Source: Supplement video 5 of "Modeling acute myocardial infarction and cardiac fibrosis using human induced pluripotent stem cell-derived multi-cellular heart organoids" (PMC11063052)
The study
The authors grow two kinds of 3D organoid from human iPSCs, cardiac organoids (COs, mostly cardiomyocytes) and multi-cellular heart organoids (HOs: cardiomyocytes, fibroblasts, endothelial cells). They compare them untreated, after chemical ischemia (50 µM CoCl2 in glucose-depleted medium), and after ischemia followed by 72 h in medium rich in glucose and calcium, as a model of reperfusion.

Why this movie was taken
Its caption gives only the number and the text does not cite it. From the file order it is probably one of the real-time calcium recordings used to analyse beating, perhaps untreated COs; organoid type and treatment are unsure. Single panel, several whole organoids in one field. Green is most likely a calcium indicator, brighter when calcium rises; the dye is not named. The paper analysed beating from calcium fluorescence over 20 s, but this file's timing and scale are not given and no clock or scale bar is printed.

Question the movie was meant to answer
Does the green signal or the shape and position of the organoids change over time, and if so how regularly and how similarly between organoids?

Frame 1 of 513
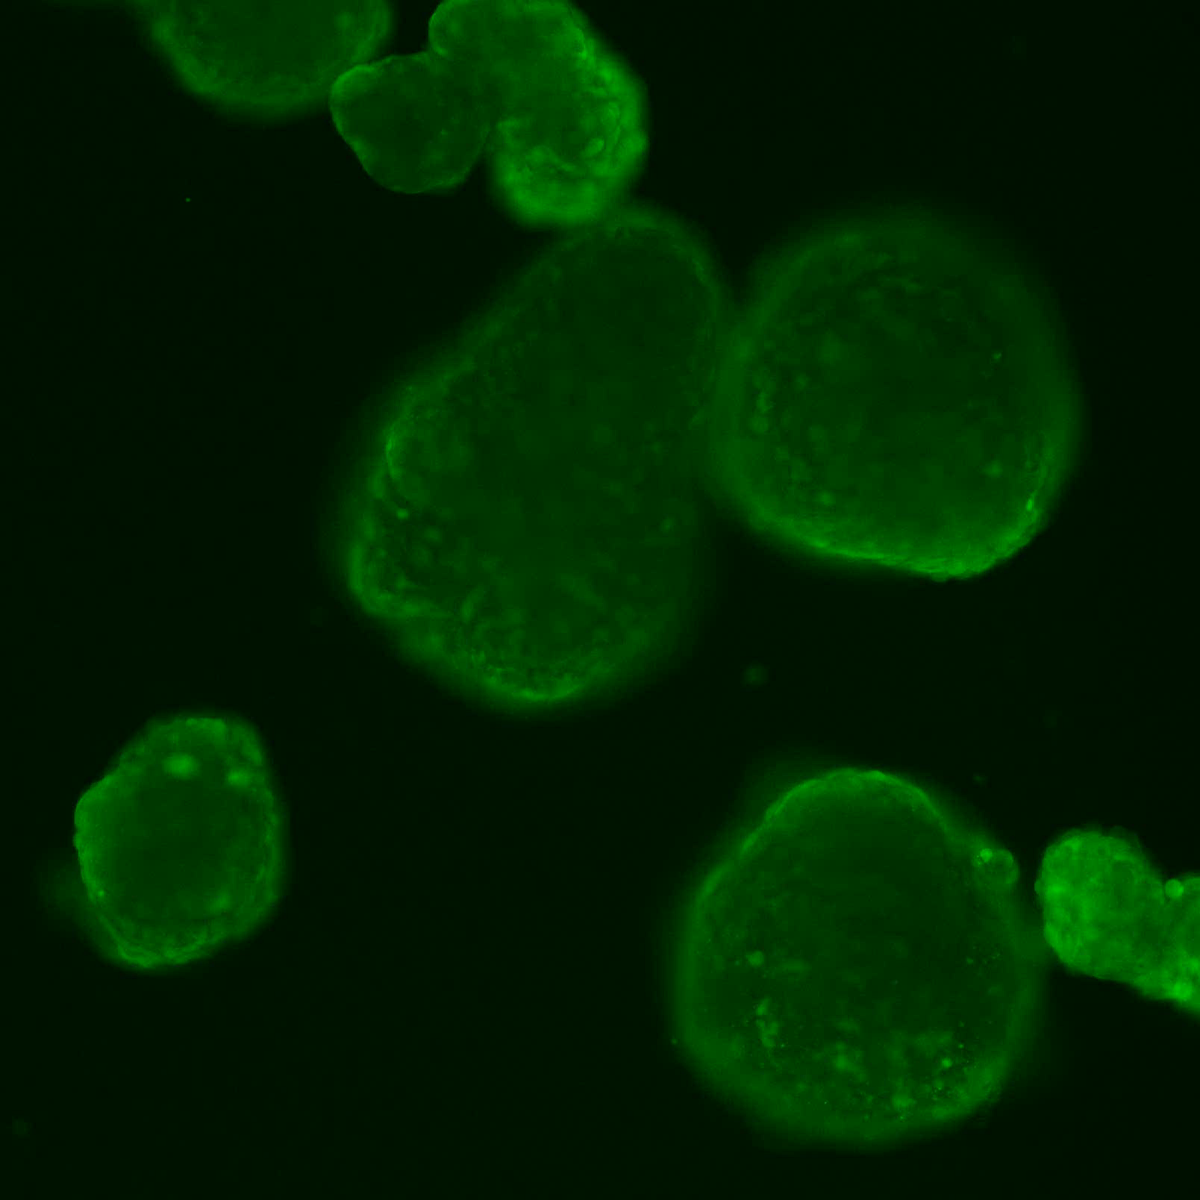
These are several separate heart organoids, each a ball of iPSC-derived tissue, mostly cardiomyocytes if they are cardiac organoids and with fibroblasts and endothelial cells added if they are heart organoids. In cardiomyocytes generally, an action potential opens L-type calcium channels, the entering calcium triggers further release from the sarcoplasmic reticulum, and the rise drives contraction until SERCA and the sodium-calcium exchanger clear it. Gap junctions pass excitation from cell to cell, so a coupled organoid flashes and twitches as one. The recording can therefore test whether each organoid has its own pacemaker rhythm, and whether those that touch share one.

At this moment most large organoids show low signal across the interior, with a brighter outer layer and scattered bright cells or clusters, which would fit tissue resting between beats, though one frame cannot separate rest from inactivity. The rim probably reflects poor dye penetration and more cells in the light path at the edge, rather than higher calcium there. The small lobed organoids are brighter throughout; they may load dye better, hold more resting calcium, or be caught mid-transient. Two large organoids abut and a lobed one meets the elongated one, but contact alone does not show electrical coupling.

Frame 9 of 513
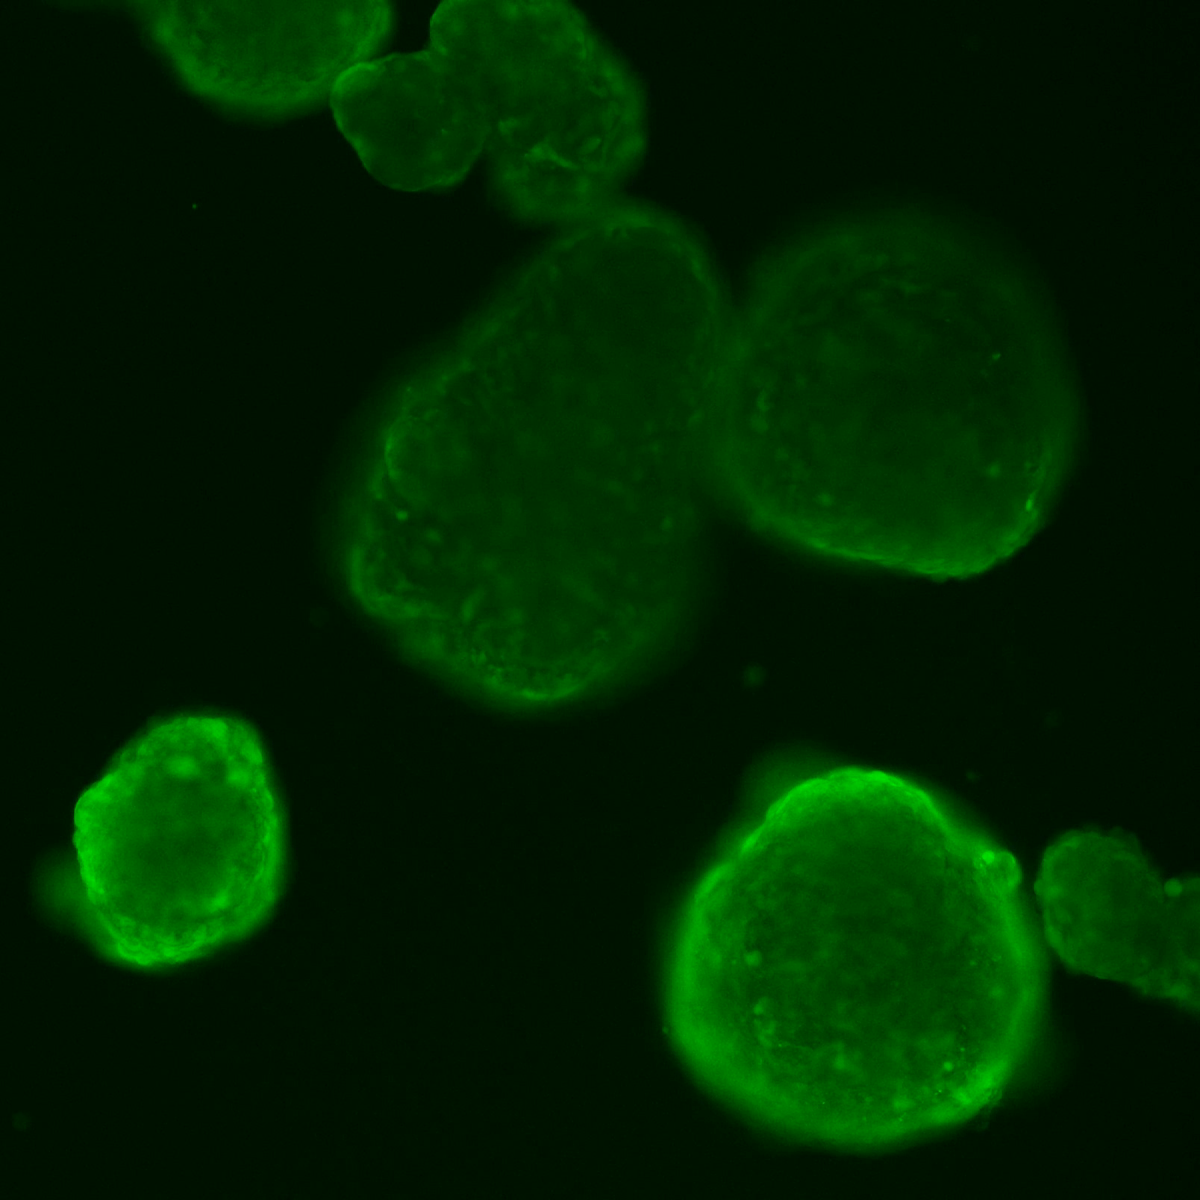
The organoids are firing calcium transients, each at its own time, so they do not share one pacemaker. The organoid at the upper edge peaks and begins to fall first, the large lower one brightens in two steps, and the small isolated one then lights up throughout from one image to the next, as expected of well-coupled cells; each image stands for two or three frames, so the true rise time is hidden. Meanwhile both bright lobed organoids dim over several frames, probably as SERCA and the sodium-calcium exchanger clear cytosolic calcium. Their opening brightness was therefore largely the tail of a transient rather than better dye loading.

The large lower organoid brightens slightly earlier around its lower flanks than at its cap, which may mean slower conduction or late-recruited regions. Contact does not guarantee shared excitation: the elongated organoid stays dim while its lobed neighbour's transient decays, and the small lobe beside that neighbour barely changes. The abutting round organoid fades slightly, perhaps finishing a weak transient. Regularity cannot be judged until transients repeat.

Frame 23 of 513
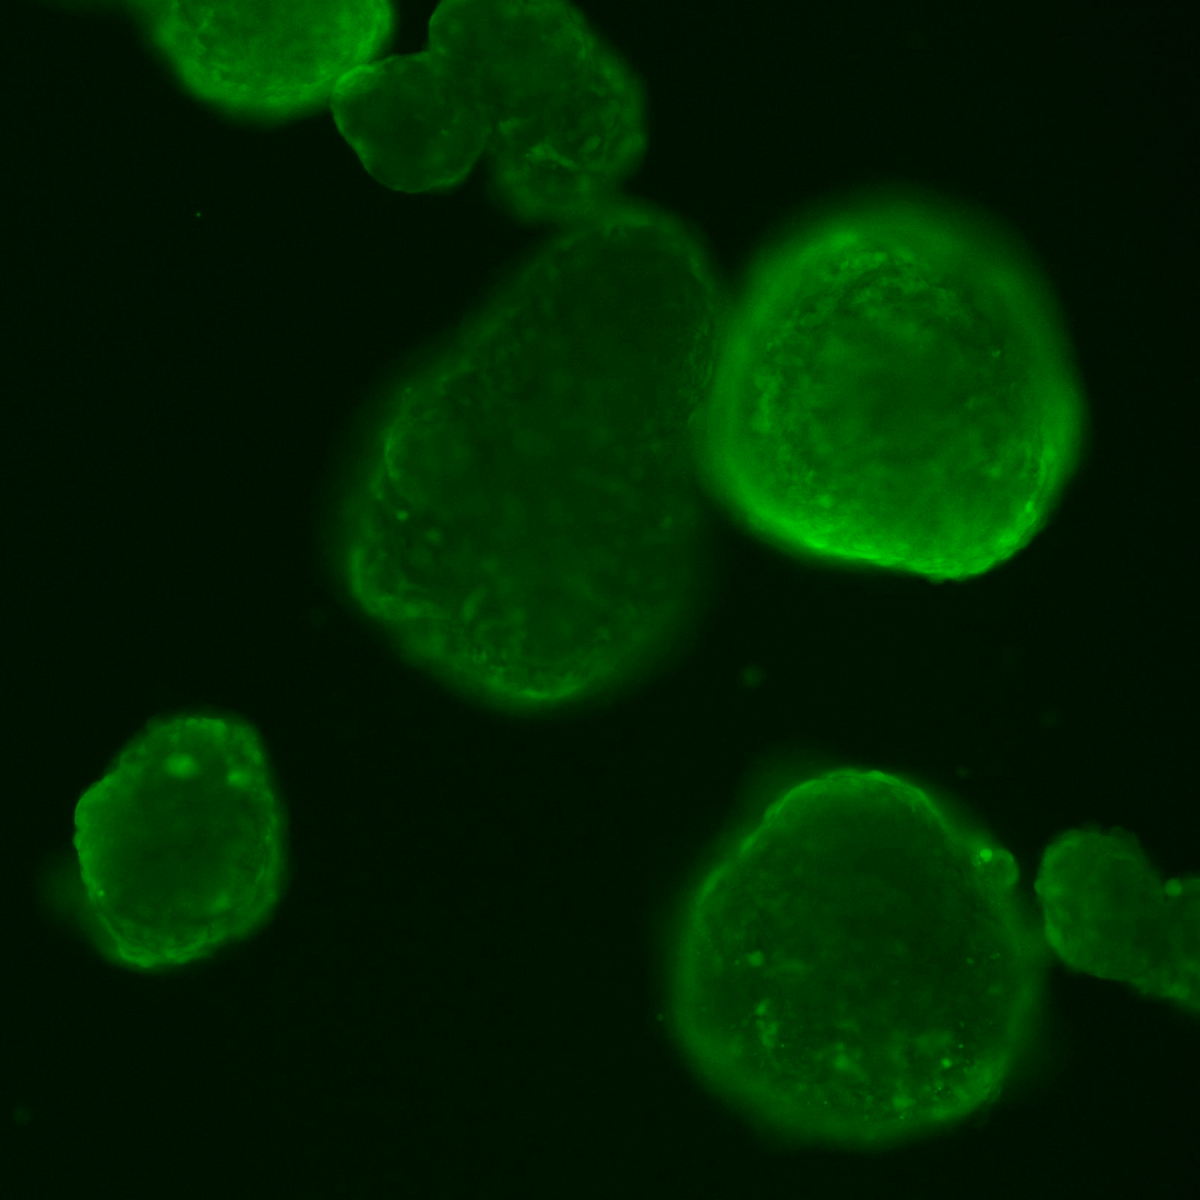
The organoids are cycling through calcium release and clearance on separate schedules, and two now repeat. The lobed organoid touching the elongated one fires again soon after its previous decay and is back near rest about five frames later. The upper-edge organoid, which had recovered from its earlier transient, is bright again now, so its cycle is probably longer than the lobed one's. The small isolated organoid and the large lower one fall gradually, consistent with calcium uptake and extrusion being slower than release.

The round organoid goes from dim to bright throughout in about two frames, as expected if gap junctions carry excitation quickly across it. This strong transient makes its earlier fading more likely the tail of a full transient than of a weak one. The elongated organoid stays dim while each touching neighbour fires, so it is probably not effectively coupled to either, or is not excitable. The small lobe also stays dim beside its firing neighbour.

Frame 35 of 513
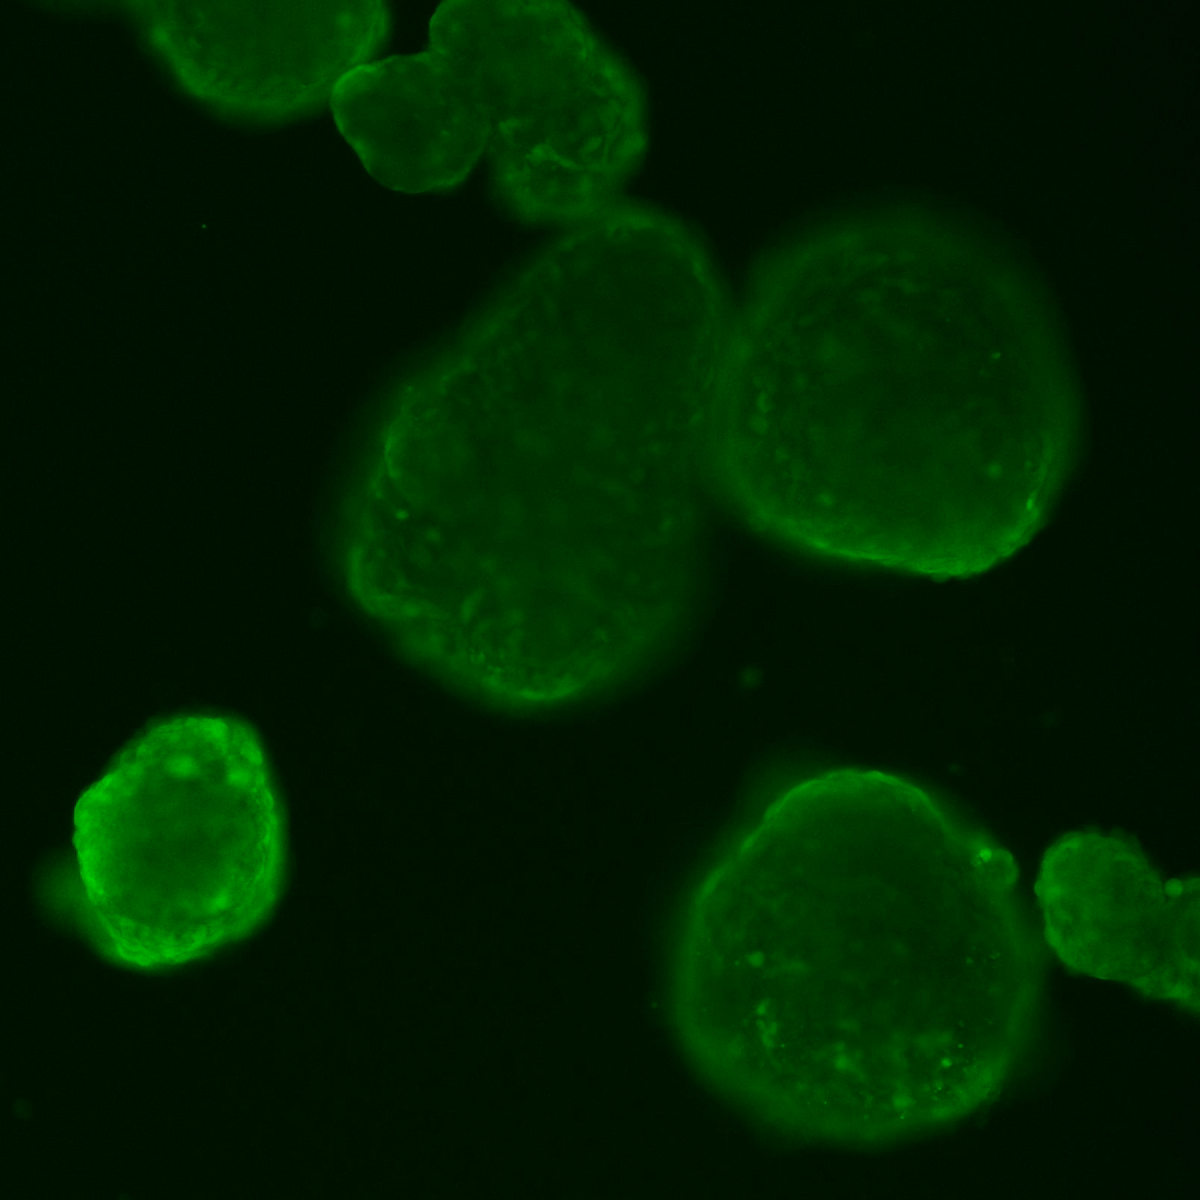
Several organoids are completing or restarting their calcium cycles, still on separate schedules. The round organoid takes about ten frames to return near rest after rising in about two, as expected when rapid channel-gated release is followed by slower SERCA uptake and sodium-calcium exchange. The upper-edge organoid falls alongside it.

The lobed organoid touching the elongated one fires again by frame 27, and so does the lobed one beside the large lower organoid. The first is near rest six frames later, while the second still holds about a quarter of its rise, so it clears calcium more slowly. They do not touch, so this shared timing is probably coincidence between independent pacemakers.

The small isolated organoid goes from dim to bright throughout between frames 33 and 35, roughly 26 frames after its first transient, so its own pacemaker can sustain repeated firing, though one interval cannot show regularity. The large lower organoid stays low, which suggests a longer pause. The elongated one again ignores its neighbours' transients, strengthening the case that it is uncoupled or inexcitable.

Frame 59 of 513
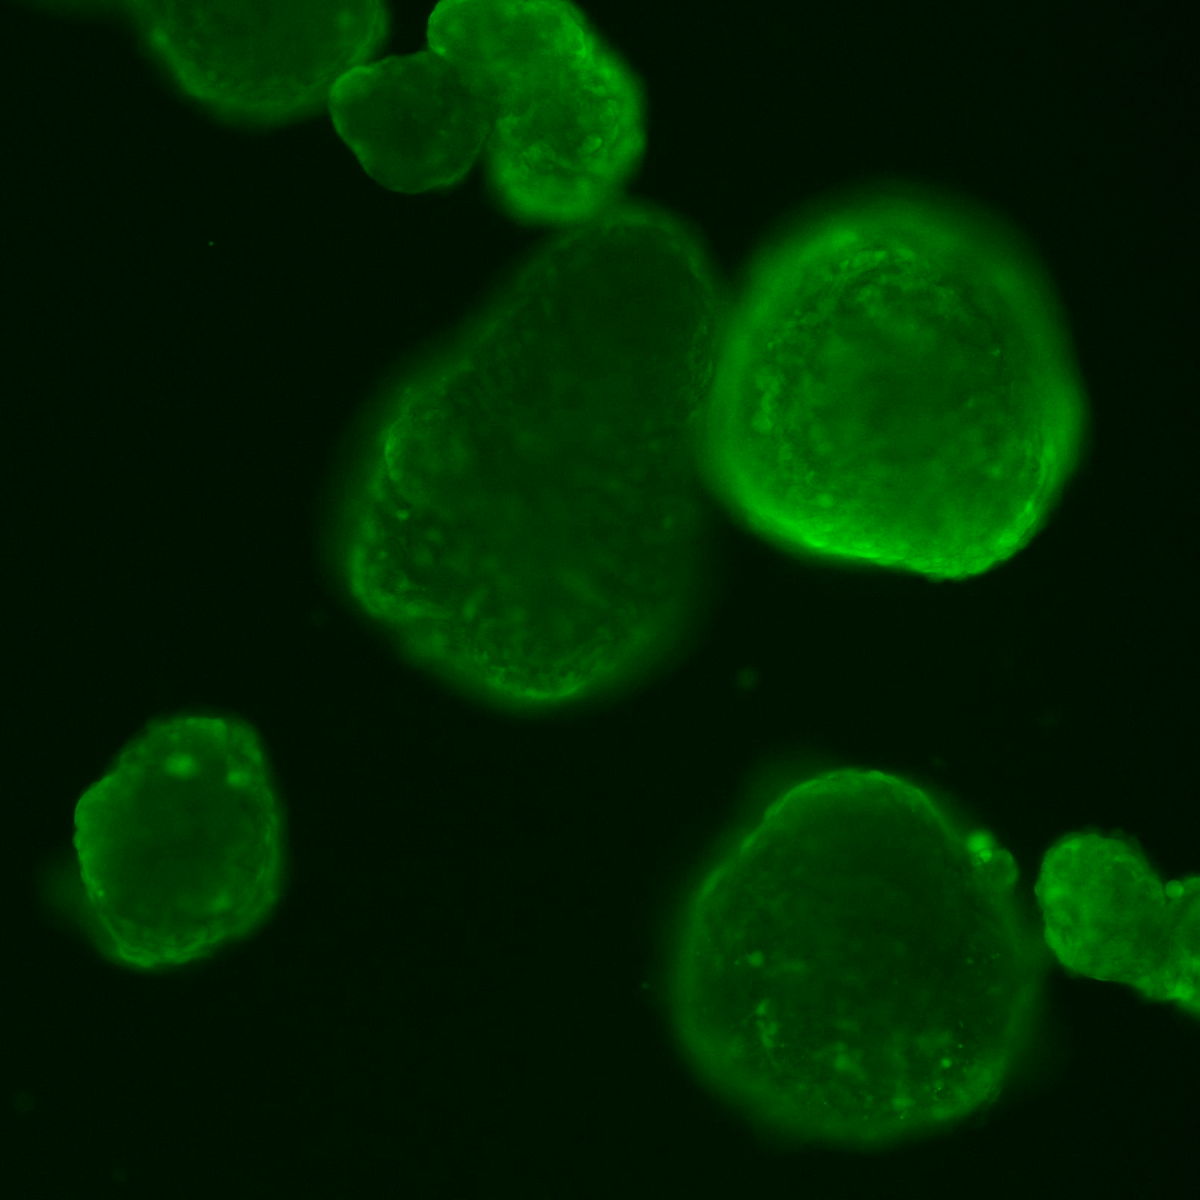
The elongated organoid is excitable after all, which corrects my earlier suggestion that it might not be. It begins to fire at frame 49, peaks at 51 and is near rest by 59, with the rise strongest along its free flank, away from both neighbours. Excitation there probably comes from its own pacemaker cells, and the weaker response near the contacts may reflect fewer active cardiomyocytes or poorer dye loading. The round organoid stays dim through most of that transient and starts to fire only at 56, about seven frames later. A delay so much longer than the round organoid's own spread argues against fast coupling, though not against slow or mechanical interaction.

Each organoid seems to keep its own period. The lobed one touching the elongated one fires at frames 43 and 59, after 27, a steady cycle of 16 frames. The upper-edge organoid starts at 43 and so repeats after about 21, the large lower one (from 38) after roughly 31, and the round one after about 34. The other lobed organoid fires again at 56, about 29 frames after 27, so its earlier synchrony with the upper one was coincidental.

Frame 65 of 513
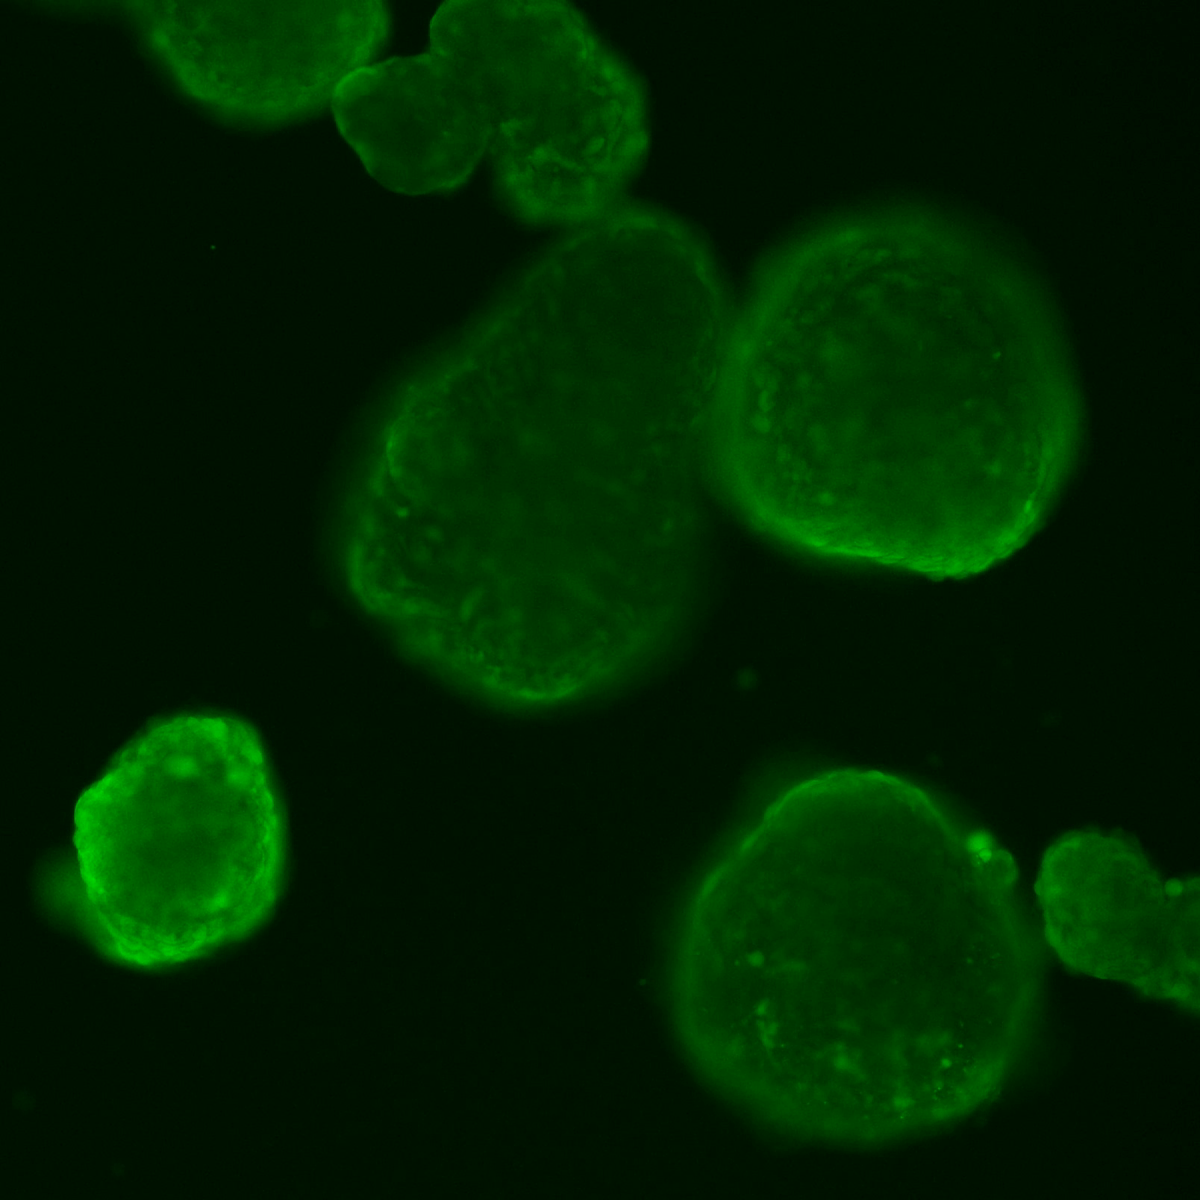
The small isolated organoid fires its third transient, about 26 frames after the second, which matches the first interval and is now evidence of a regular intrinsic pacemaker. It is dim at frame 60, begins to brighten at 61 and is strongly bright throughout by 64, so calcium here builds over about two successive images.

Meanwhile the round organoid and both lobed ones clear calcium together, the lobed ones approaching rest while the round one still holds about a third of its rise. Their shared decline reflects nearly coincident beats, not a common rhythm.

The elongated organoid is near rest, yet its narrow end is drawn toward the round organoid after the latter's touching edge has pulled inward. The same tug followed the round organoid's beat at 22, when the elongated one was quiet, so the two are probably mechanically attached even though calcium does not visibly cross.

The large lower organoid and the upper-edge one remain quiet between beats. One round cell at the small bud on the large organoid is an exception: it has brightened since about 49 and stays bright while its host rests, so it follows its own slow calcium course.

